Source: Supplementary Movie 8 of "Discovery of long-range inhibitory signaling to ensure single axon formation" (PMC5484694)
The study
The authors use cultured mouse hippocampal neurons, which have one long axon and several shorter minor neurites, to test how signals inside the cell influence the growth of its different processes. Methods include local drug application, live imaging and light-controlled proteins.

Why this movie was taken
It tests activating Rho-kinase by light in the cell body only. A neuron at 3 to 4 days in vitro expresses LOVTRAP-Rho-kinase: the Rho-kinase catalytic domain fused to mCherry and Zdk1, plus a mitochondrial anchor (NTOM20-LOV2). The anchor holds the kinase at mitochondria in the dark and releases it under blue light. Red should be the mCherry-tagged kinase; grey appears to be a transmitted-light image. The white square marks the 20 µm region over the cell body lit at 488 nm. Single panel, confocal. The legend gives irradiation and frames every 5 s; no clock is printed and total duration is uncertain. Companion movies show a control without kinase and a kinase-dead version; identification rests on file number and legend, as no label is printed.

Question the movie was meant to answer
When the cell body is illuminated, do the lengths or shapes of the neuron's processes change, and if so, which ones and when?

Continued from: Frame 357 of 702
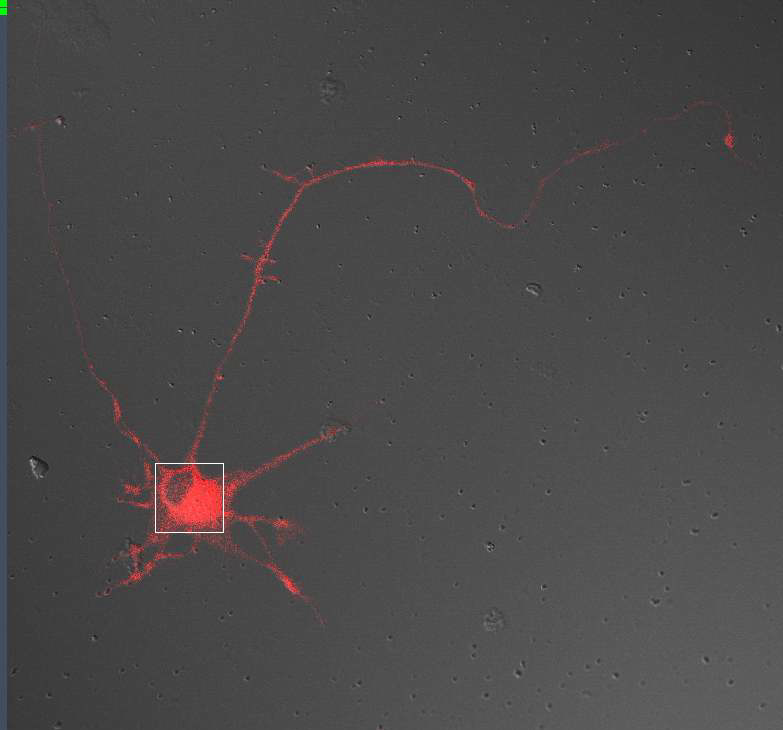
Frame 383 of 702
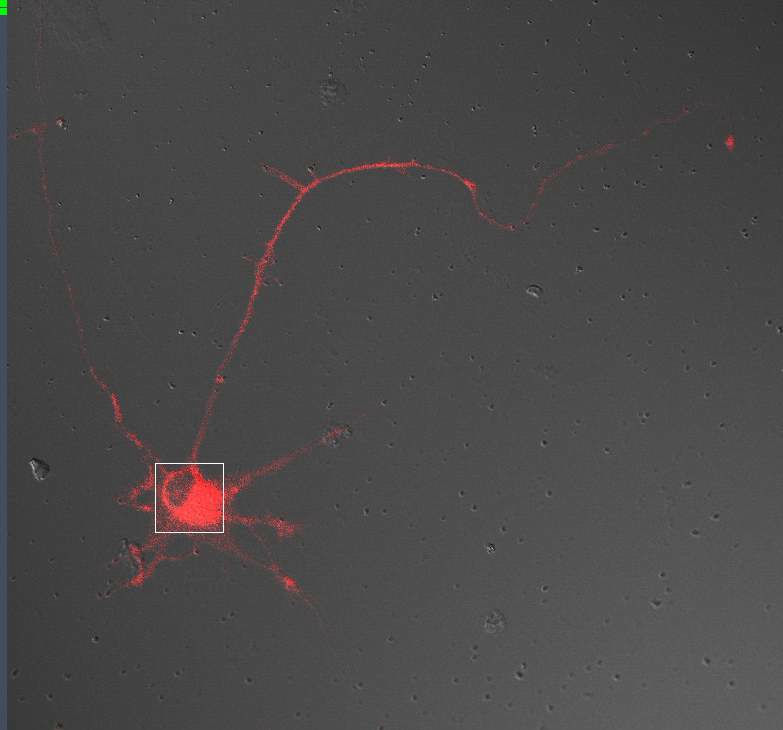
About 27 min after the likely onset of light, several minor neurites lose kinase signal together, but this is not good evidence of a shared contraction. The 40 µm neurite's shaft dims by nearly half while its debris stops moving inward, and the lower-right neurite's distal shaft and swelling dim too. At the same time the nuclear outline sharpens and the axon and left process brighten. This repeats a cycle of roughly 12 min that started before the light and accompanies slight drift of the field, so the focal plane is probably moving off the lower-lying neurites.

The lower-left neurite changes more than this. Its filled end recedes about 5 µm, continuing its earlier loss and leaving a faint trace to the same tip, which suggests cytoplasm draining from a process that still adheres. The right-hand branch keeps its reach.

The axon keeps its course. Its spikes shrink and its side branch fills, while signal strengthens all along the shaft. A travelling actin wave is therefore not needed. The distal swelling stays in place, so the axon has not retracted.

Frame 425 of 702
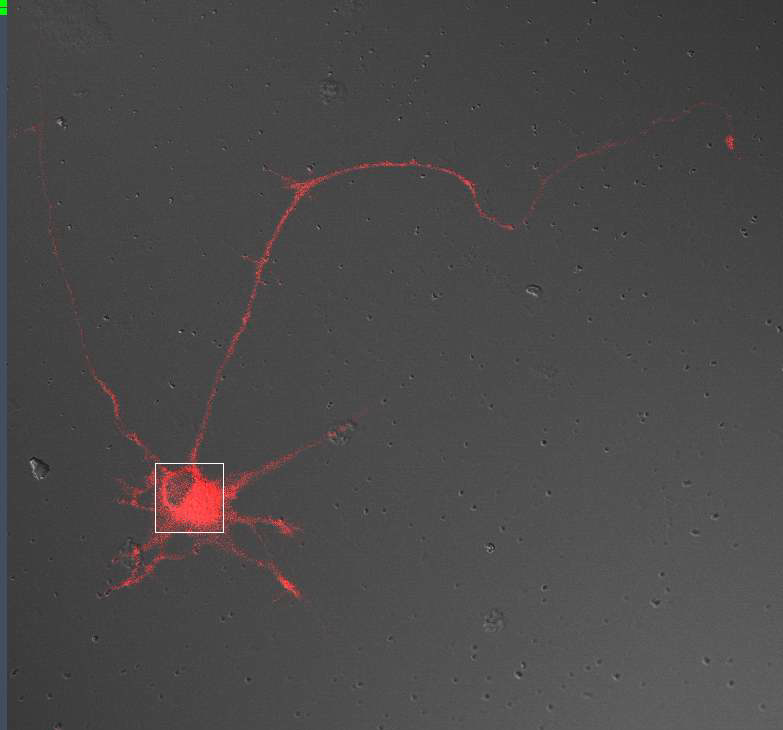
About 30 min after the likely onset of light, the minor neurites are partly refilling. The lower-left neurite pushes its kinase-filled end out by roughly 3–4 µm, regaining part of what it lost. The 40 µm neurite's debris eases 1–2 µm away from the soma, mostly early, so its rearward movement can reverse. Sustained contraction by freed Rho-kinase should not do this readily while light presumably continues; a loosened grip or a pause in rearward flow would.

The lower-right neurite gathers its swelling into a blunt end with a small side spike, while signal beyond fades to a trace. The right-hand branch keeps its reach, and the twigs left of the soma rearrange.

The axon keeps its length, and its distal stretch is again traceable to the swelling. Its side branch spreads at the base, probably through actin protrusion. Near the soma, a small node disappears and a thickening brightens about 20 µm farther along, possibly moving cargo, though continuity is uncertain.

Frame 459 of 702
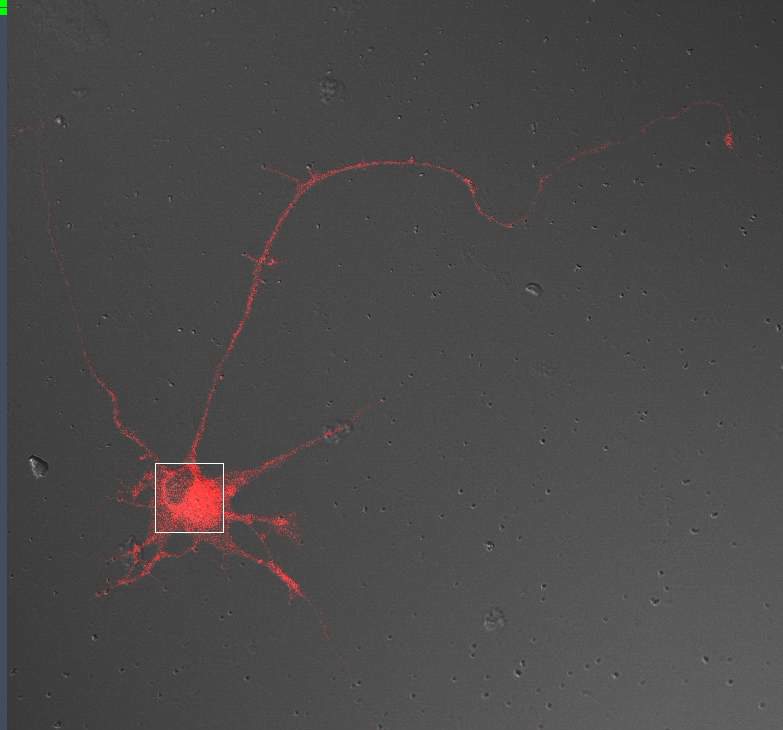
About 33 min after the likely onset of light, the minor neurites are still protruding in places, so any kinase freed in the soma has not imposed general retraction. The lower-left neurite carries its kinase-filled end another 3–4 µm outward, and the right-hand branch spreads its club-shaped tip into a small fan, probably an actin-rich growth cone reopening. The lower-right neurite refills its thin distal process, but only to about 40 µm, some 10 µm short of its reach in the first minutes of light. Beneath the shuttling, this neurite is therefore losing its distal shaft.

The 40 µm neurite's debris shifts only about 1 µm toward the soma, while kinase signal strengthens along the thread beyond it, showing that the neurite still extends past the debris.

The axon keeps its distal swelling in place. Spikes re-form on both sides of its mid-shaft thickening, while the side branch empties from its broad base to a thread. The left process fades distally without clear shortening as the nuclear outline softens, which fits the recurring focus change.

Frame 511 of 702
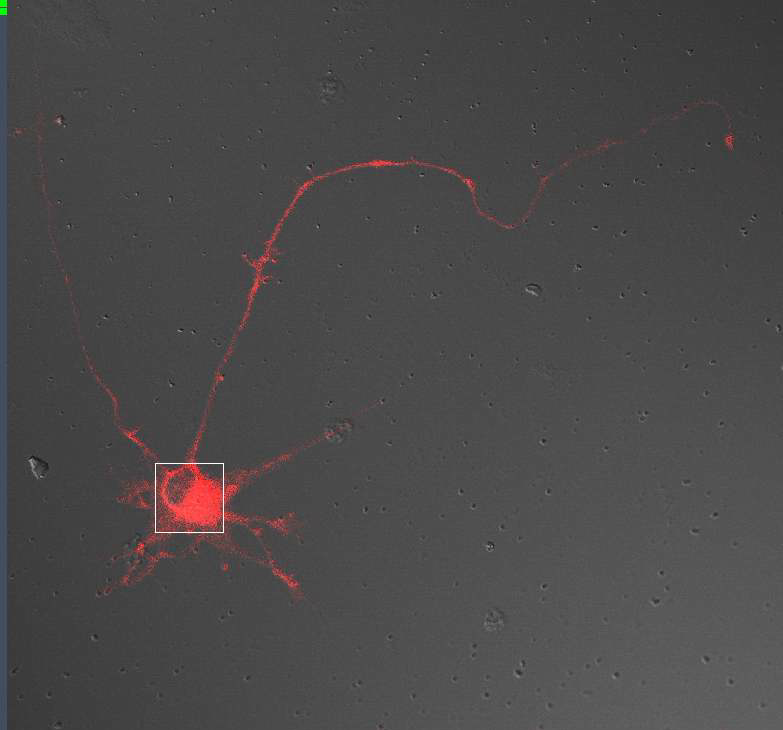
About 37 to 38 min after the likely onset of light, the lower-right minor neurite loses another stretch of its shaft. Its distal thread drops out of the kinase signal, so the traceable end moves in by about 10 µm to the swelling itself. In transmitted light a very thin strand still runs on, so the process has thinned and emptied more than it has let go. In other hippocampal neurons, contraction through Rho-kinase and myosin II similarly leaves a thin membranous remnant behind a retraction bulb (PMC4179426). Here the slow pace and a dark-phase start leave the cause open.

The 40 µm neurite's shaft dims, yet its debris does not move inward and the thread persists; the lower-left filled end recedes 2 µm. The nuclear outline sharpens meanwhile, so focus contributes. The right-hand branch's fan becomes sparser at the same reach, while the twigs left of the soma spread into a ragged veil and a small rounded bud appears beneath the soma, so protrusion continues.

The axon's side branch empties almost out of the kinase signal but remains in transmitted light with the same tip, so it has not retracted. The axon shaft brightens beyond the branch point and the mid-shaft spikes multiply. The axon itself keeps its length.

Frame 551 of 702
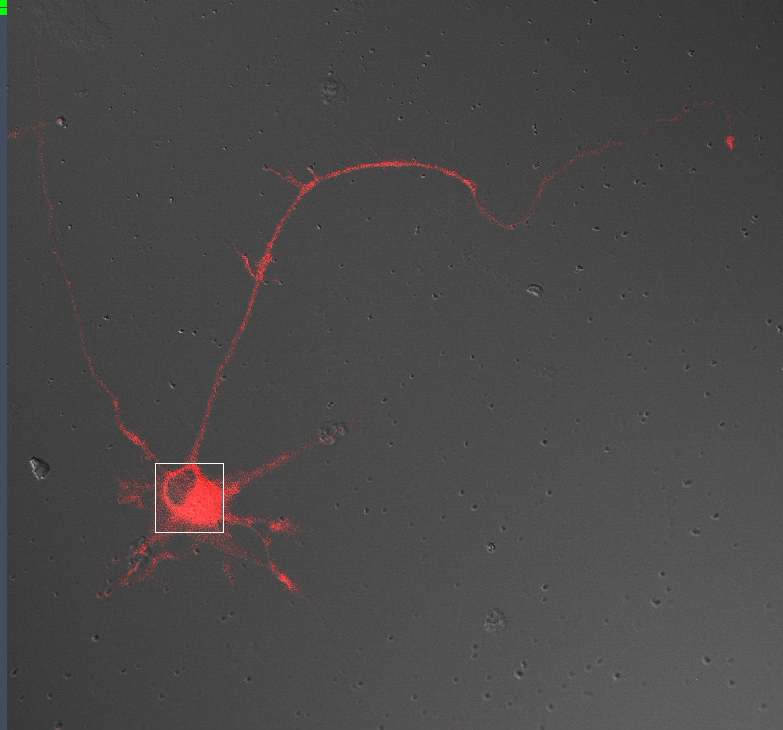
About 41 min after the likely onset of light, debris on the 40 µm minor neurite is moving again while the axon protrudes anew. The debris, still for the first half of the interval, moves roughly 2 µm toward the soma. The thread beyond it fades but keeps its course in transmitted light, so this is another bout of rearward movement along the neurite, still confined to one process. The right-hand branch gathers its sparse fan into a compact club at nearly the same reach. The lower-right neurite compacts its swelling, with only a flickering trace beyond it. Twigs left of the soma keep a ragged veil, and the bud beneath the soma spreads into a thin twig reaching 2–3 µm farther, so new protrusion continues near the lit soma.

The axon's side branch refills from about frame 525 along its persisting thread and frays at the end, while the mid-shaft spikes resolve mainly into one long oblique spike. Local actin assembly probably shapes both. The distal swelling stays put, so the axon is not shortening.

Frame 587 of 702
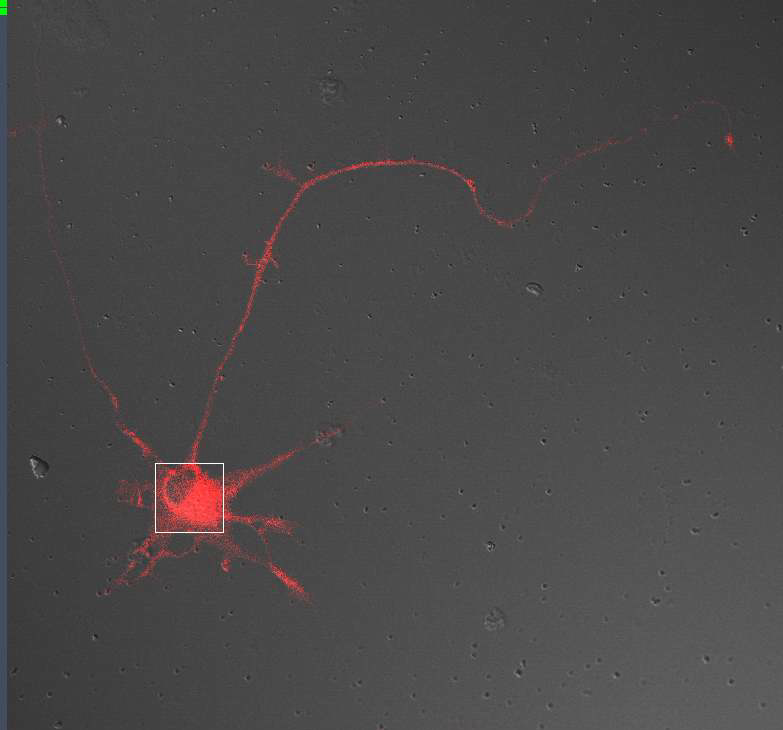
About 44 min after the likely onset of light, the minor neurites are mostly refilling and reshaping at fixed lengths, so sustained somatic irradiation has still not produced a shared collapse. The lower-right neurite spreads its compact swelling about 3–4 µm distally into a broad, blunt end, but its former distal process no longer refills with kinase. The right-hand branch opens its club into fine streaks at nearly the same reach, probably through renewed actin protrusion. Only the small twig beneath the soma clearly draws in, by 2–3 µm, gathering into a rounded bud again.

The 40 µm neurite refills to its debris, which creeps about 1 µm toward the soma. Faint signal beyond it is again traceable, confirming that the thread still extends past the debris.

The axon replaces its long mid-shaft spike with shorter spikes on both sides. Its side branch persists with a frayed tip, and the distal swelling stays in place, becoming more compact. Local protrusion therefore continues without axonal retraction.

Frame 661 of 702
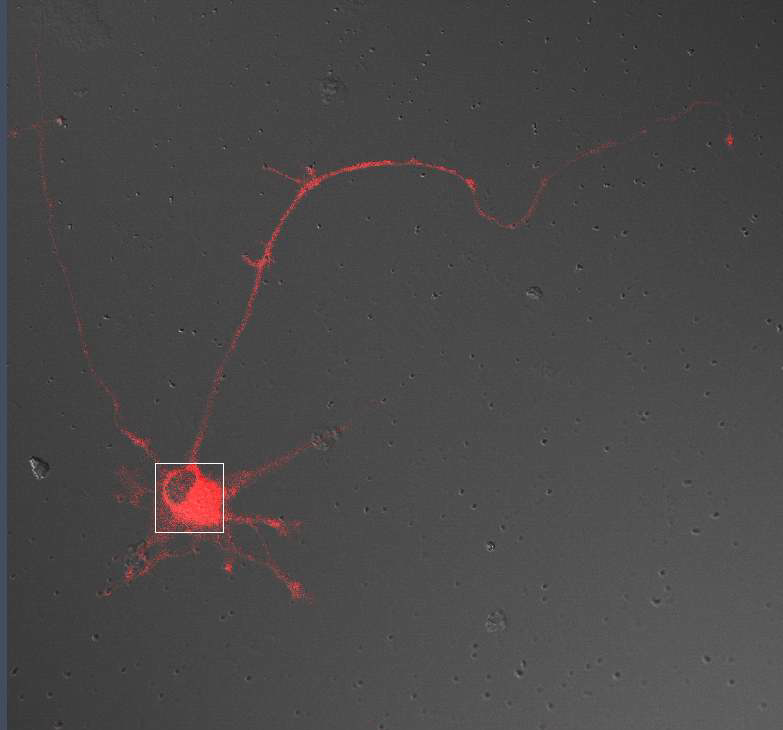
About 50 min after its likely onset, irradiation has probably just ended, since the mark I tied to it disappears between frames 651 and 653, about 40 s before this frame. The minor neurites have still not collapsed. The lower-right neurite gathers its broad swelling into a compact club at the same reach, while the shaft behind it thins and nothing refills ahead of it. The right-hand branch also regathers a club without shortening, and the twig beneath the soma lengthens, then returns to a bud. The debris on the 40 µm neurite moves only about 1–1.5 µm closer to the soma.

That neurite's shaft and the lower-right swelling dim late, as the nuclear outline sharpens and the left process becomes traceable farther. The same pattern recurred about every 12 min and began before the mark vanished, so it is probably refocusing; crediting kinase recapture would be unsafe.

The axon keeps its length. Its side branch narrows to a thread, a short spike beside the branch point has re-formed since about frame 612, and the shaft there brightens, consistent with continuing local actin protrusion.

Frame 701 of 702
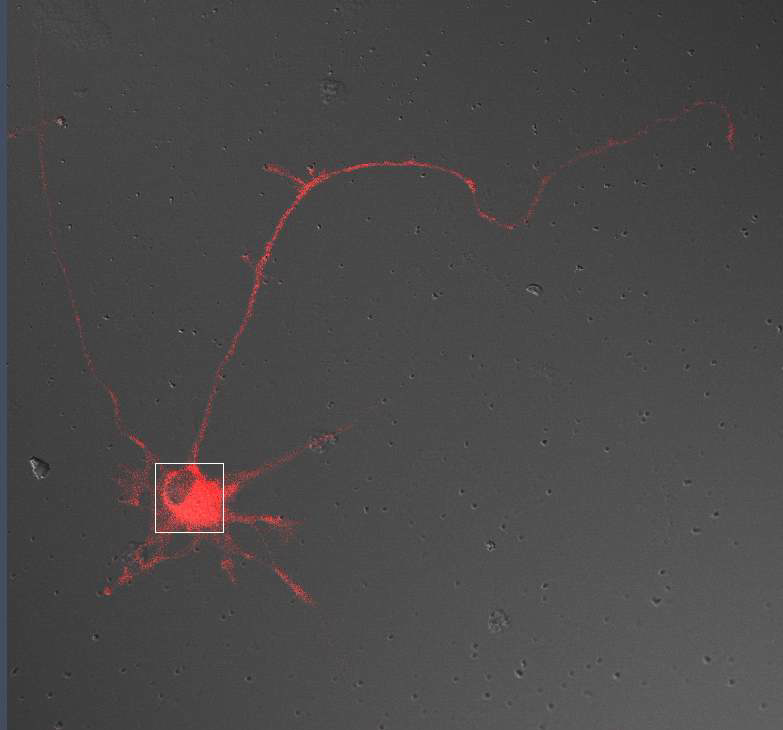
About 4 min after the light probably went off, the minor neurites are filling outward, with little change in length. The lower-right neurite stretches its club along the shaft at almost the same reach, the lower-left neurite carries kinase-filled cytoplasm about 6 µm to its tip, and the bud beneath the soma lengthens by 1–2 µm. Kinase recapture could relax contraction, but similar refilling occurred under light. The right-hand branch loses and regathers its club in place.

The 40 µm neurite remains traceable in kinase signal roughly 20 µm past its debris, which creeps on inward by about 1–1.5 µm. Because this continues after the light and the thread does not shorten, the debris travel reads better as rearward movement along the neurite than as neurite retraction.

The axon retains its length. Its mid-shaft spikes shrink, its side branch thickens, and its distal swelling elongates. Compared with the first frames, the lasting changes are in minor neurites: the lower-right neurite's thick shaft has receded by about 20 µm, leaving only a thin strand, and the lower-left neurite's distal filling is weaker. The axon has not retracted. One neuron cannot show that Rho-kinase caused this, since the lower-right neurite began to empty before the light.

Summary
This hippocampal neuron balances protrusion against actomyosin contraction. Rho-kinase is known to favour contraction, and light over the soma should free its catalytic domain from mitochondria. If frames are 5 s apart and the unlabelled mark reports irradiation, light ran from about frame 60 to frame 652, roughly 5 to 54 min.

Before light, the lower-right neurite already filled, then began to empty (frames 1–59). Under light its distal shaft thinned in steps, around frames 205–280 and 459–511, until only a thin strand remained. The lower-left neurite lost distal filling from about frame 319 and only partly recovered. The 40 µm neurite kept its reach, while debris on it travelled inward from frame 145 onward. The right-hand branch cycled, ending fuller at about its starting reach, and small twigs near the soma kept protruding. The presumed axon and its side branch kept their reach, while the spikes came and went. A shared brightening and dimming of about 12 min, begun before the light, is probably focus. Kinase release and myosin activity were never directly visible.

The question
Partly. Some minor neurites change and the axon does not retract. The clearest case is the lower-right neurite: its thick shaft recedes by about 20 µm, from about 50 to 30 µm, most of it under light (compare frames 59 and 587). The loss shows in both kinase signal and transmitted light, so it is not only focus. The 40 µm neurite does not shorten, and the others change by a few micrometres. Timing suits Rho-kinase-driven contraction in part, but emptying began in the dark. In the companions, the no-kinase neuron keeps its longer minor neurite for its 24 min, whereas the kinase-dead neuron also loses a thin short process. One cell each cannot decide; lengths from many neurons would.

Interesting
1. Debris and a kinase-rich bead move about 16 µm inward in bouts along the 40 µm neurite, peaking near 2.5–3 µm/min, while a thread persists beyond. Retrograde actin flow carries particles at 1–5 µm/min in other cells and needs myosin II (PMC2518865). The movement is certain, the mechanism is not, and it continued after the mark vanished. Coated beads with labelled actin, with and without blebbistatin, would test it.

2. The lower-right neurite thins to a strand without losing its course. Rho-kinase- and myosin-dependent retraction leaves such remnants in hippocampal axons, but within 10–20 min (PMC4179426); here it takes most of the recording. I am confident of the thinning, less so of its cause. A membrane label, microtubule marker and myosin reporter in z-stacks would test whether the shaft is squeezed empty.

3. The axon's spikes and side-branch fan come and go. Travelling actin waves at 2–3 per hour occur in other hippocampal neurons (PMC5741660), but here axon, soma and left process brighten together about five times per hour, so a wave is not shown. LifeAct kymographs with focus control would tell.

